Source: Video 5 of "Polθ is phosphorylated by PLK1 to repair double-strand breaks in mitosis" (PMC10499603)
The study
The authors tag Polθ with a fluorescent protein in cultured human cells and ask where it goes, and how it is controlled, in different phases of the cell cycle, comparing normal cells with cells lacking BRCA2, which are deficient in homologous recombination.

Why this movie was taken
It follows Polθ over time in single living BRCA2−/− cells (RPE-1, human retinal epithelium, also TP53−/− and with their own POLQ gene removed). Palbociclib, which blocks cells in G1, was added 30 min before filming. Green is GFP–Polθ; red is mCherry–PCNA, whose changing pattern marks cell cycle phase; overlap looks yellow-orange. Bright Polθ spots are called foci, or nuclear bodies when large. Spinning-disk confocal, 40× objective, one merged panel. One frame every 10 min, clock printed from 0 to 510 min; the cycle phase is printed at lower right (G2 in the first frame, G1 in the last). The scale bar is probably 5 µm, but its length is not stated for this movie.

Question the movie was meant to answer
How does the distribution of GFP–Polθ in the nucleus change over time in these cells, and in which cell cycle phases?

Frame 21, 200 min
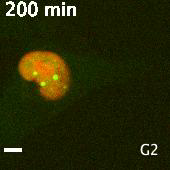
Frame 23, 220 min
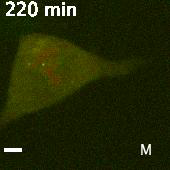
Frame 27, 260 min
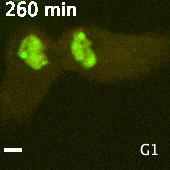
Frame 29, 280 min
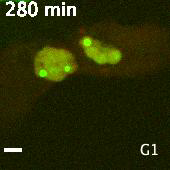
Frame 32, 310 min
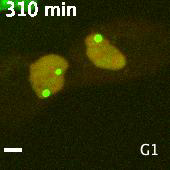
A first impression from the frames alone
A transient, chromosome-wide coat of Polθ forms within 20 min of anaphase, more selective than PCNA's return. Polθ is not enriched on the separating sets at 240 min, gathers in patches on pole-facing sides at 250 min and covers both lumpy nuclei at 260 min, about sevenfold over cytoplasm against about threefold for PCNA, then smooths out by 280 min. Both sisters do it together, over far more chromatin than a few lesions need. Inference: release from mitotic phosphorylation may allow general chromatin binding, so mitotic exit could be a licensed window for scanning or repair; unusually fast import into compact nuclei is the alternative. The pole-facing start is itself unexplained.

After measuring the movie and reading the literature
Repair enzyme refills newborn nuclei ahead of PCNA
As these cells finish dividing, the tagged repair enzyme Polθ gathers on or in both new nuclei sooner than the replication protein PCNA does, and where the bright "coat" then fades the nucleus is swelling with little or no net loss of Polθ; whether the coat is binding to DNA or simply import was not tested.

The test that would settle the idea could not be run: these movies have no DNA dye, no inert nuclear reporter and no bleaching, and frames are 10 min apart. What follows is description; the mechanism is untested.

In mitosis Polθ spreads through the cell, leaving a few foci on the chromosomes. In the main movie both separating sets lack a coat at 240 min, carry patches at 250 min and are covered at 260 min, about sixfold over cytoplasm for Polθ and 2.5-fold for PCNA. The return was seen in all four other movies opened, in wild-type, BRCA2-/- and POLQ-/- rescue cells, so it does not depend on BRCA2 loss. Polθ was ahead of PCNA in 7 of 7 tracked daughters with normal Polθ.

Three parts of the first reading change. First, the coat is not generally transient. Concentration fell by 30% or more in 4 of 7 daughters and little or not at all in 3, while total nuclear green never fell more than 11% below its starting value. In the main movie one total rose and then lost 13% from its peak as the nucleus grew 1.8-fold. Swelling explains most of the fading; a small release is not excluded. Second, the coat is not an overshoot: the first ratio was no higher than the last in 7 of 7, and in the main cell it matches the ratio in G2. Third, PCNA is slower, and reaches Polθ's ratio in 4 of 7 daughters but not in two others within the film.

The return is quick, but only in the main movie do the nuclei seem to hold the whole mitotic pool within 20 min. Elsewhere totals rise a further 1.2- to 2.3-fold. The pole-facing start is present here by 1-2 px but reverses in 4 of 14 measured plates.

Some binding to chromatin remains possible. Patches appear before the cytoplasm empties, and in the aphidicolin-treated wild-type cell Polθ outlines chromosome lumps more sharply than PCNA. Against a special window, PCNA rises in the same frame. The 10A mutant, which lacks PLK1 sites, also leads PCNA in 2 of 2 daughters, though by less (1.3-1.7 against 2.3-5.8). That is one dim cell with sensitive background, and the paper shows 10A strongly nuclear in G1.

The paper analyses foci and bodies; its figures skip or do not score this interval. Broad chromosome affinity without a repair role is known for many other proteins (PMC6353955). What is new is a modest description of when diffuse Polθ returns. A repair window is inference.

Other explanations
(a) Chromosome-wide binding released by mitotic dephosphorylation, a licensed scanning or repair window: about 0.15. For: patches before the cytoplasm empties, chromosome-shaped contrast. Against: no overshoot of the nuclear/cytoplasmic ratio in 7 of 7, little or no net loss when it fades, PCNA rises too, nothing shows repair. Untested. 
(b) The lead needs PLK1 sites: about 0.07, overlapping with (a). For: Polθ/PCNA ratio-of-ratios is 1.3-1.7 in the 10A cell against 2.3-5.8 with WT Polθ. Against: 10A still leads PCNA in 2 of 2 daughters, its median green also falls up to 25% in one daughter, a different background choice gave 10A ratios of 12-15 (cytoplasm near zero), and the paper's own image shows strong diffuse nuclear 10A in G1. One dim division, unmatched display scaling. 
(c) Pure DNA compaction: about 0.1. Against: the compact metaphase and anaphase sets show no Polθ coat. No DNA channel, so not tested directly. 
(d) Artefact of display or compression: under 0.05 for the green coat; likely for fine red texture and few-pixel offsets. 
(e) Pole-facing start from the order of envelope and pore assembly: untestable here, sign inconsistent.

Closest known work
Nearest on Polθ, PMC10499603 (source; passages and figures opened): the same videos; reports foci and bodies. What is left is a description of the diffuse pool's return at mitotic exit. Nearest on behaviour, PMC6353955 (opened at passages): over 100 of 501 transcription factors are enriched on mitotic chromosomes, and added positive charge increases this independently of import; same class of bulk affinity, but transcription factors measured at metaphase. PMC12661054 (opened at passages): CIP2A-TOPBP1 recruits Polθ to mitotic chromatin, scored as prometaphase foci; no telophase coat in the passages read. Abstracts only, not tests: PMC6751209 (53BP1 dephosphorylated in late mitosis, lesions in G1), PMC3480639 (Repo-Man on bulk chromatin in anaphase), PMC9849139 (pore assembly at mitotic exit).

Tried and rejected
General transience: rejected, strong fading in 4 of 7 tracked WT-Polθ daughters. Large release: rejected above about 11%. My earlier claim that almost the whole pool moves within 20 min: narrowed to the main movie, 1 of 4 measured divisions. My earlier claim that PCNA later reaches an equal or higher ratio: true in 4 of 7. Consistent pole-facing start: not supported. 10A as a negative: rejected. BRCA2 dependence: rejected. Not used: 10A values after frame 55 in a check (background box contaminated), frame 26 masks that merged whole cells, WT-rescue daughter 0 in a check (mask merged, tracking failed), and the last frame of BRCA2-/- daughter 1 in a check (track jumped to its sister). Tracking started one frame late for WT + aphidicolin and WT-rescue in a check.

